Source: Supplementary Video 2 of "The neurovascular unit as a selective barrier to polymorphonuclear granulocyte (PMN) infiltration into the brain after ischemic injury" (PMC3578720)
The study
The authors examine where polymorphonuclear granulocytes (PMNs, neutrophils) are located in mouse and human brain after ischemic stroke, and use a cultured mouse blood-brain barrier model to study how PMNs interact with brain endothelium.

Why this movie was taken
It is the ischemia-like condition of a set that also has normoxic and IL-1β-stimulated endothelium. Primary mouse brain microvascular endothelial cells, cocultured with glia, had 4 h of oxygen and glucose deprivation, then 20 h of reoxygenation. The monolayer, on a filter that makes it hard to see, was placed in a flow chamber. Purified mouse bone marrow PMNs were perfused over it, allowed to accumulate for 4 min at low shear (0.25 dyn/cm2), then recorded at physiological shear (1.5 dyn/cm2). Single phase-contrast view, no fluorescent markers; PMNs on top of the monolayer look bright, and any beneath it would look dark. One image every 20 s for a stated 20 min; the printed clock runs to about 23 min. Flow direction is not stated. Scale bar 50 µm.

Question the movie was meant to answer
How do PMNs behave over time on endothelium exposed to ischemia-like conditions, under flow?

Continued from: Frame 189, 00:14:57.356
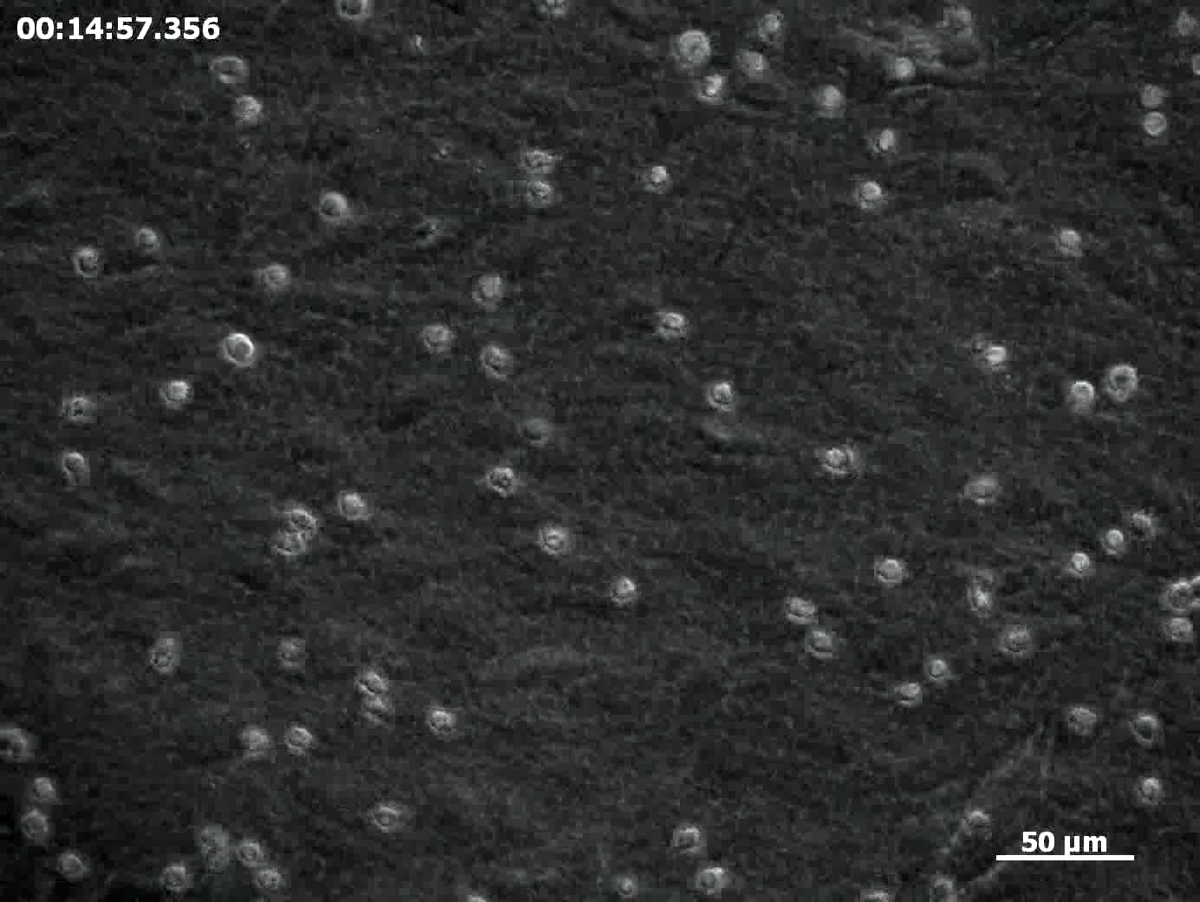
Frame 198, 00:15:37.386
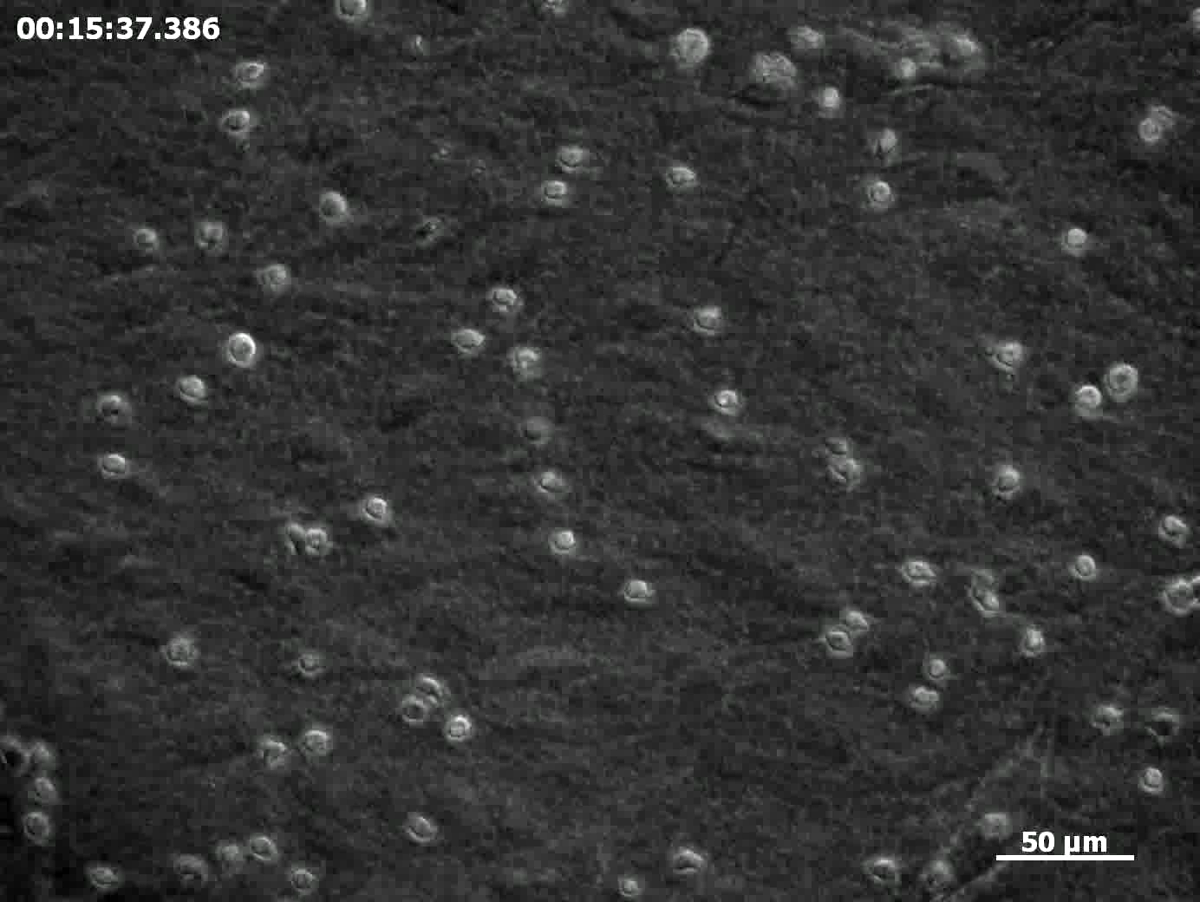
The PMNs keep crawling with little net loss, and several contacts are being reworked by cells that pull, slide and let go. Most advance about 5–18 µm along the usual drift in 40 s, while the large round cells stay anchored. One PMN of an upper-left pair slips several micrometres backward as its partner goes forward, so movement is not simply set by drag.

Below the left centre, a PMN draws out obliquely into a thin, dark-streaked shape, then rounds up beside its partner about 20 µm further on. Protrusion followed by rear retraction fits, and here a strong stretch ends in continued adhesion, not loss as earlier. A two-lobed body right of centre separates into two PMNs, while cells near the top gather into a broad outline.

A chain of three at right loses a member, and a PMN at left vanishes as one appears about 47 µm down the drift: slipping or replacement. A narrow, dark-edged PMN in the left pair and a dark-centred one at lower right deserve following; crossing remains undemonstrated.

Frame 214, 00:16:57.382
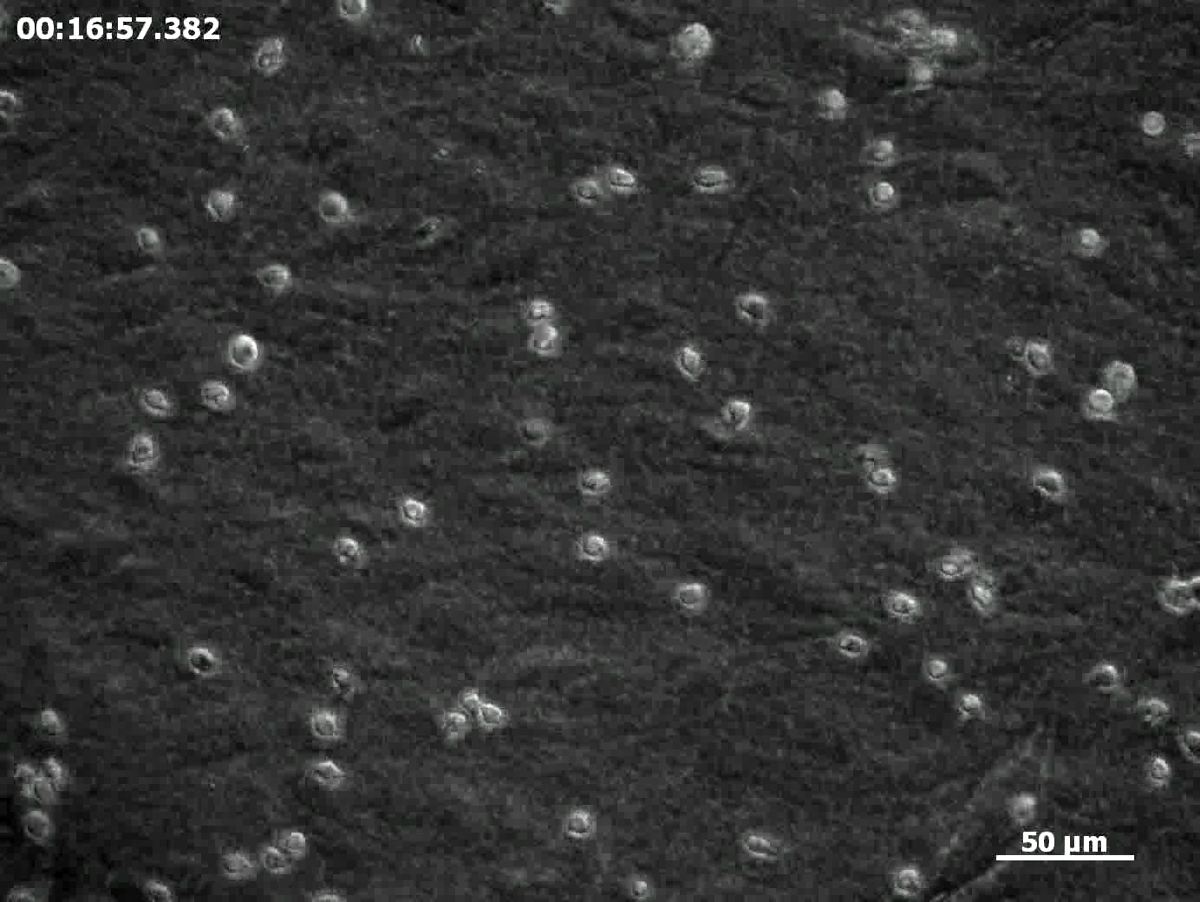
The PMNs keep crawling, and their grip still varies from cell to cell, but the endothelium loses about a tenth of them in these 80 s with few replacements. Most mobile cells advance about 5–20 µm along the usual drift, while the large round cells stay anchored. One upper-left PMN moves about 11 µm across the drift, and its neighbour slips slightly backward.

Adhesion also fails and probably recovers: a lower PMN appears to travel about 55 µm in two fast steps and then stops, as if integrin bonds broke and re-formed, although replacement is possible. A large granular body near the top vanishes within 20 s, probably by detachment.

Unequal speeds remake contacts. Near the centre, a rear PMN catches the one ahead, and three cells below draw together, while a pair at upper right splits.

The narrow, dark-edged PMN in the left pair is no longer seen, and a dark-centred central crawler brightens within 20 s, so neither supports crossing. A faint grey disc near the centre stays fixed as neighbours crawl on, as it has since the first frame, so it is not a PMN that crossed during this recording.

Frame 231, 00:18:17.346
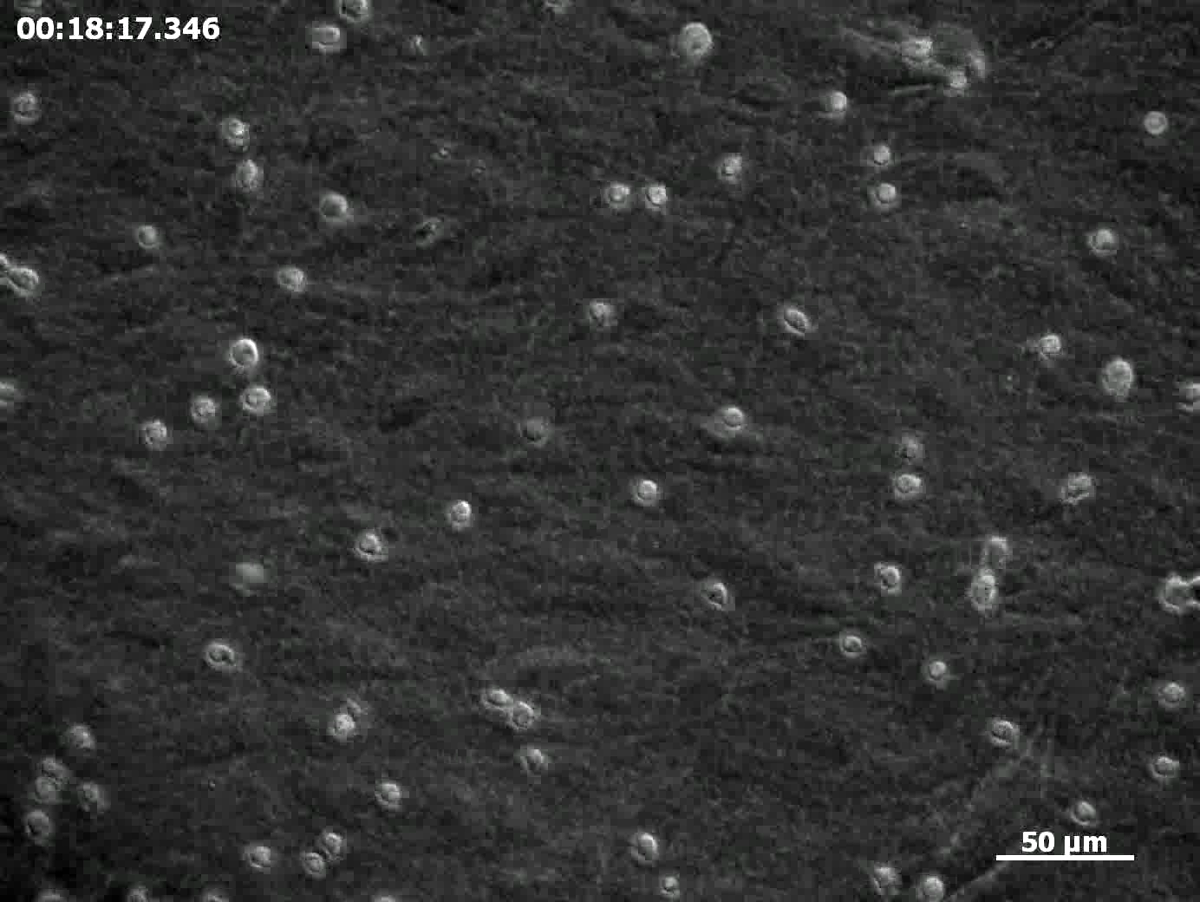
The PMNs go on crawling, but more slowly: the median cell now covers about 6 µm per minute, against about 10 µm earlier, and some slip or let go. Slower renewal of adhesions or fading chemokine drive could explain this. Most mobile cells advance about 6–18 µm along the usual drift in 80 s, while the large round cells and a vertical pair at upper right stay anchored.

Loss can follow a period of firm hold: one central PMN barely moves for a minute, becomes compact and bright, then disappears within 20 s. Rounding probably shrank its integrin contact until drag won. One of a central pair and a lower PMN also vanish.

Other cells seem to slip and regain their grip. A lower PMN jumps about 22 µm and then slows, and the compact cell that left a trio appears about 28 µm further on, although replacement is possible. Blurred discs suggest PMNs still pass just above the endothelium.

No dark cell remains where PMNs disappear, favouring detachment over crossing. The grey central disc is unchanged, so it still cannot be called a crossed PMN.

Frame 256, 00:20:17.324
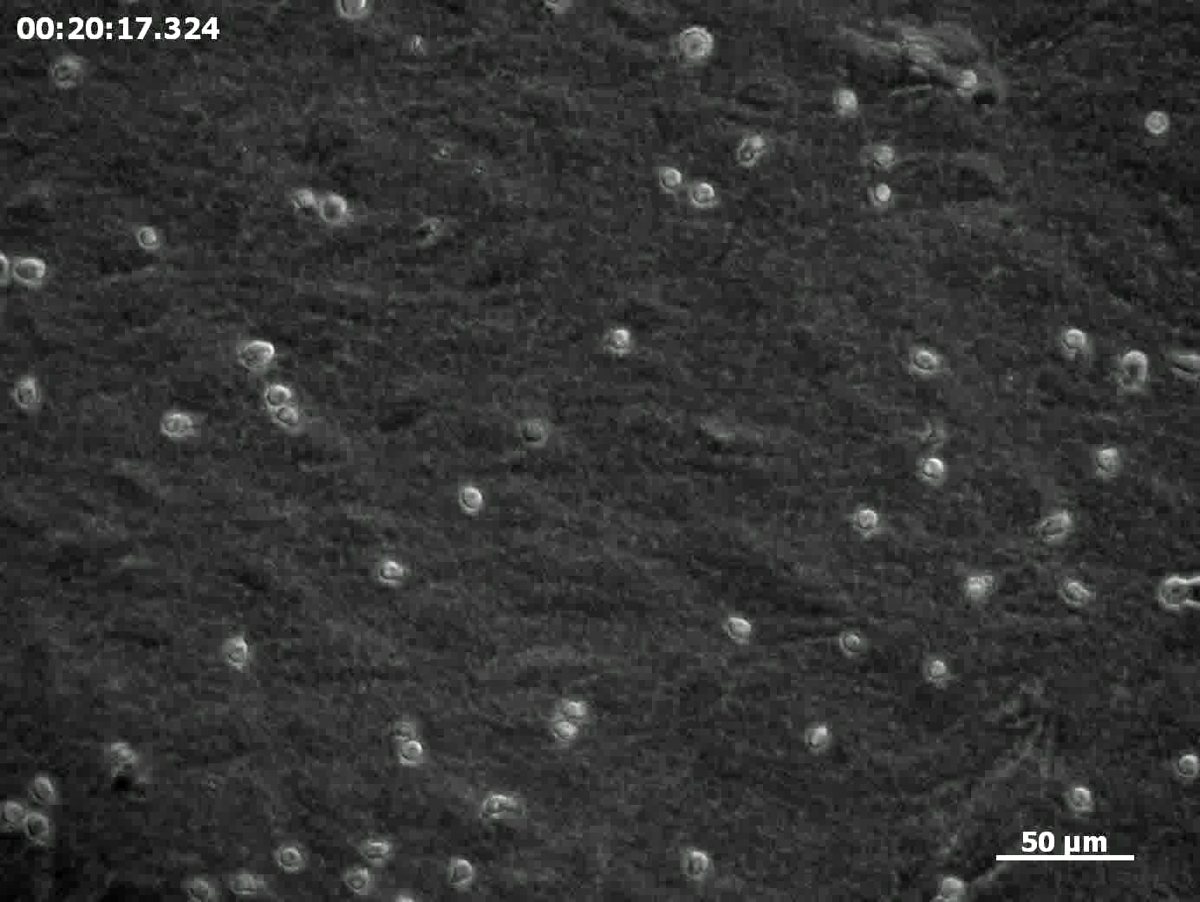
The PMNs are losing speed, and a few now seem to pass through the endothelium. The median cell covers only about 4 µm per minute, while net loss continues at a few cells per minute.

The clearest change is phase contrast. Beside the upper-right endothelial ridge, a bright PMN dims, becomes half bright and half dark, and by the end moves away as a dark body with a pale crescent. At lower left, a PMN turns from bright to dark within 20 s and then shifts about 7 µm. At lower right, a PMN beside another ridge stretches, shrinks to a small bright remnant and leaves a grey, half-dark body in its place. PMNs sinking between or under endothelial cells would look like this; extreme flattening on top is less likely but not excluded without a side view.

A small bright PMN is therefore not always one about to detach. On top, a large body at right resolves into two PMNs; one stays while the other crawls about 24 µm away. One central PMN vanishes as another appears about 70 µm down the drift, by slipping and recapture or replacement. A near-stationary PMN right of centre disappears from an endothelial relief visible since the start, so detachment is likeliest. A large round PMN at right shifts about 6 µm, so its anchorage is not permanent.

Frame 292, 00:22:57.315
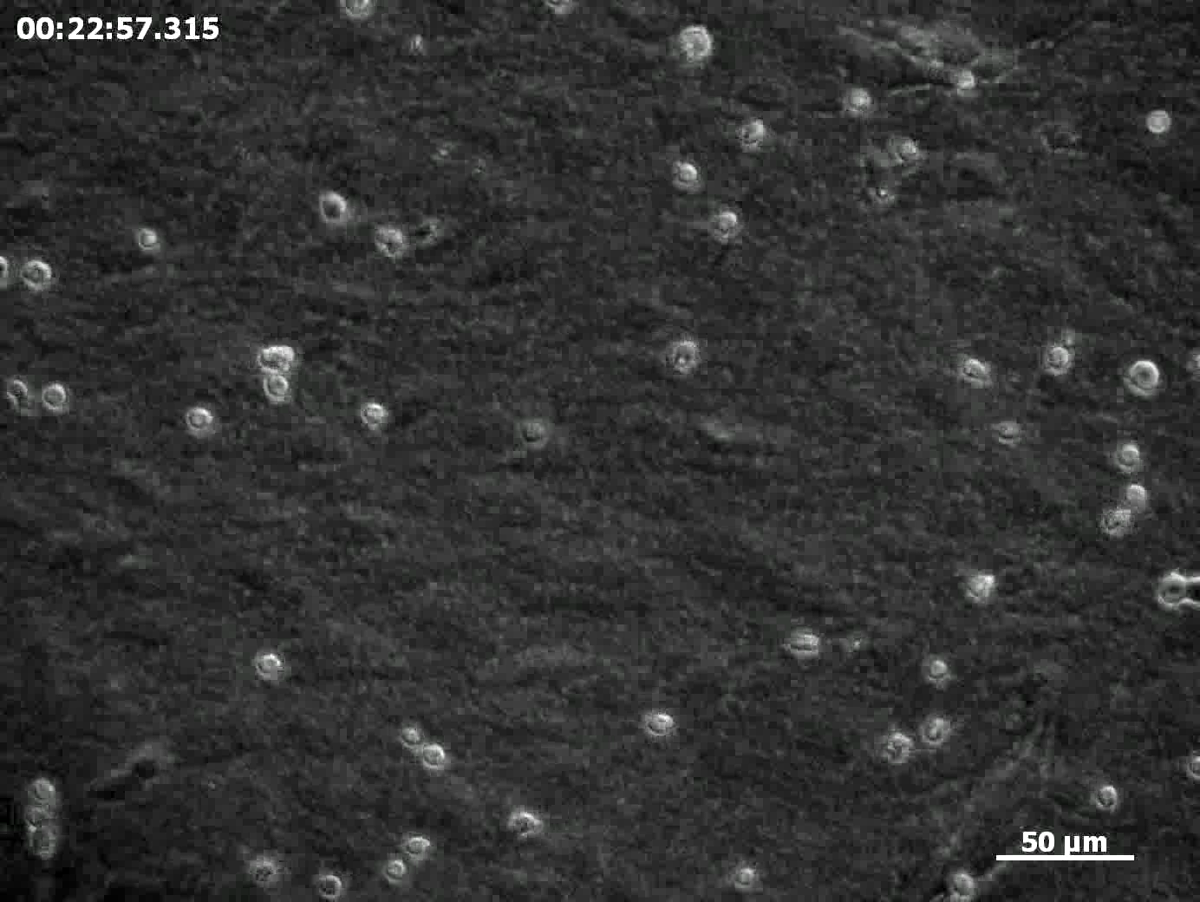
The endothelium loses a few more luminal PMNs, but the main event is that three phase-dark bodies, each derived from a PMN that had been bright, go on moving. At upper right one glides about 30 µm in small steps with a pale crescent on one side. At lower left another shifts about 10 µm, rests for about a minute and draws out into a streak. At lower right the half-dark body darkens beside its ridge and creeps about 10 µm. Fixed filter features cannot do this, and PMNs the authors mark as crossed in their companion IL-1β movie share this low relief, so crossing and crawling beneath the endothelium are likely here; very thin luminal cells cannot be excluded without a side view.

The ghostly PMN right of centre crawls about 26 µm while staying pale, so it is a living, flattened cell of uncertain level. Another nearby fades in place over two minutes to a speck, unlike the abrupt losses elsewhere. At lower left, a bright PMN slides about 9 µm against the drift, compacts and then disappears, probably by detachment.

On top, the ghost's former partner covers about 75 µm in bursts and pauses, then catches a slower neighbour, suggesting repeated slip and regrip. Most others barely move. The central grey disc has not moved.

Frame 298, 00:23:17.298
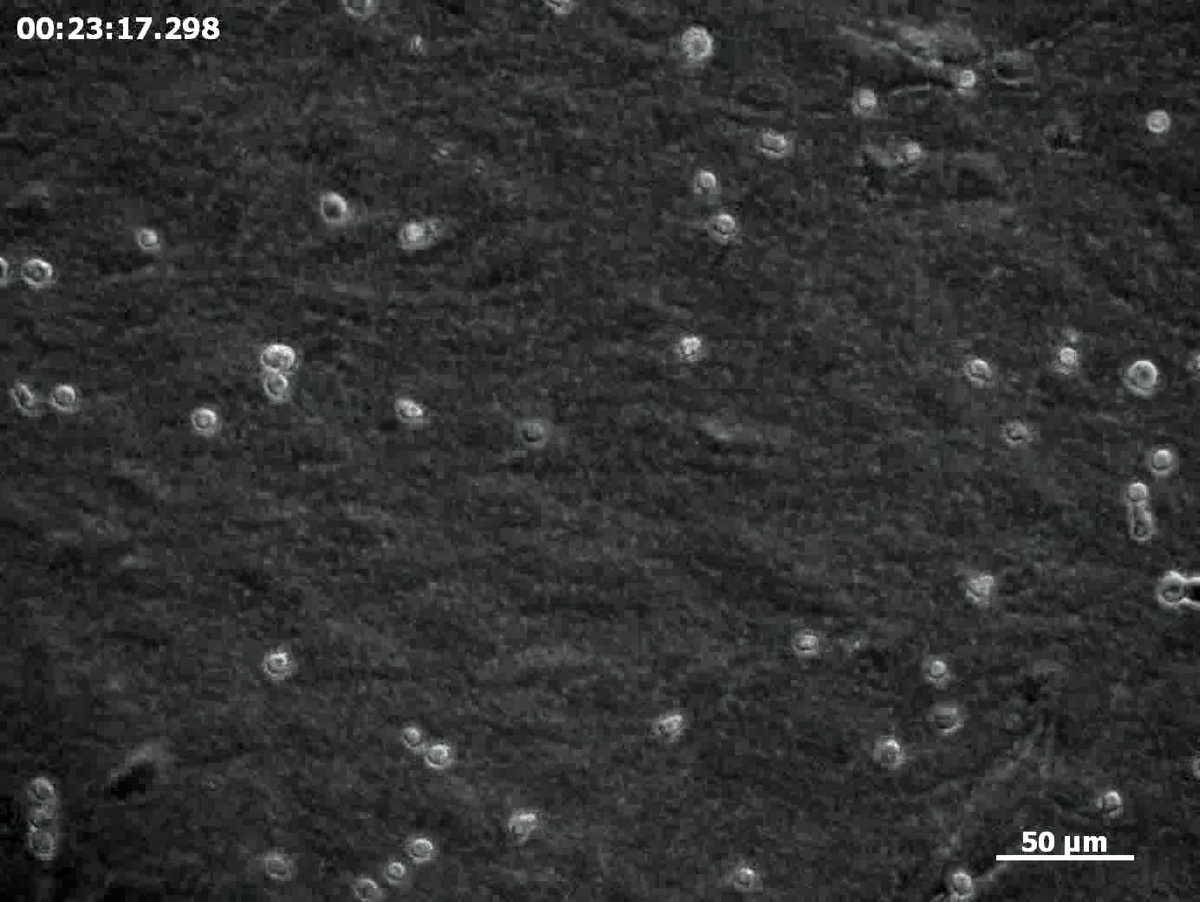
The endothelium keeps nearly all its PMNs over these 20 s, and one more seems to leave the luminal surface by sinking, not by washing away. At upper right, the lower member of the long-anchored vertical pair, already shrunken and dim, is replaced by a dark, angular body beside its old place. This again fits crossing, though one interval is too short to be sure.

Mobile cells advance about 4–13 µm along the usual drift, while most PMNs, including the large round cells, barely move. One of a lower-right pair slips about 4 µm backward as its partner spreads and dims. A granular central PMN becomes compact and bright, probably by actomyosin contraction.

The lower-left dark body gathers from a streak into a thicker form and shifts several micrometres against the drift. This strengthens the case for a motile PMN sheltered from shear between or under endothelial cells. A dark-edged oval also appears beside the upper-right endothelial ridge, too briefly to interpret.

An upper-left crawler reaches the fixed dark-edged body and overlaps it, which does not settle its level. The central grey disc is unchanged. After OGD and reoxygenation, then, luminal crawling and detachment are the dominant PMN behaviours here, with a few late, probable crossings.

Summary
Captured PMNs grip endothelium with integrins, polarise through actin and crawl by renewing their adhesions, as known from other flow studies; no molecule is seen here. From 0 to about 2 min the endothelium was still being loaded: PMNs came and went quickly, and numbers rose from roughly 95 to about 130. Between about 2:00 and 2:40 landing faded and PMNs passing above changed from round rings to streaks, so shear was very probably raised then. By 3:17 about 100 remained. Many polarised together at 4–4.5 min. Crawling became general after about 5:30 and was fastest at 8–12 min, with a median near 10 µm per minute, biased along one axis, probably downstream, while several large round cells barely moved. Some PMNs moved across or against the bias, so drag alone does not explain the motion. Pairs and chains repeatedly formed and split. From about 12 min losses gradually outpaced arrivals, leaving about 50. From about 16 min crawling also slowed, even in cells that had been fast. After about 19 min, three bright PMNs turned phase-dark and kept moving, and a fourth may have followed.

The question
The movie largely answers it. On OGD-treated endothelium PMNs arrest, polarise and then crawl persistently on the luminal side (6:17–16:57), with reversible shape changes, late slowing and gradual detachment. Crossing is probable but rare and late: the dark bodies at upper right, lower left and lower right (from 19:17) each arose from a bright PMN and moved, like those the authors mark as crossed in the IL-1β movie. Thin luminal cells are not fully excluded without a side view. Earlier dark-looking cells brightened again or vanished. The central grey disc, the dark patch in the right cluster and the dark-edged upper-left body are present from the first frame and are not evidence of crossing. Counted the same way, the normoxic movie lost nearly two thirds of its PMNs and the IL-1β movie kept about the same number, so retention after OGD lies between. Late slowing occurs in all three, so it is not specific to OGD. These are single movies, so the comparison is only suggestive.

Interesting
1. Large round cells stay almost fixed beside crawlers for much of the movie, though one at left creeps nearly 20 µm in all, mostly late. They could be PMNs with non-recycling integrins, or a different or immature bone-marrow cell type. The difference is clear, its cause unknown. Test: Ly6G and maturity markers live, with LFA-1 or Mac-1 blockade.

2. Several PMNs became compact and bright before vanishing, probably because contraction shrank the adhesive contact until flow won. Yet at least one shrinking PMN left a dark, moving body instead, so the same look may precede detachment or crossing. Two conversions happened beside endothelial ridges, perhaps favoured exits; the number is too small to tell. Test: labelled endothelial junctions, footprint imaging by interference reflection, and faster frames.

3. PMNs catch slower neighbours, pair and separate, and some seem to slip tens of micrometres and stop beside another cell. Cells may act as brakes or capture sites, or unequal speeds may simply cause meetings. Pairing is clear; recapture is uncertain at 20 s sampling. Test: individually labelled PMNs, fast imaging, and L-selectin or PSGL-1 blockade.

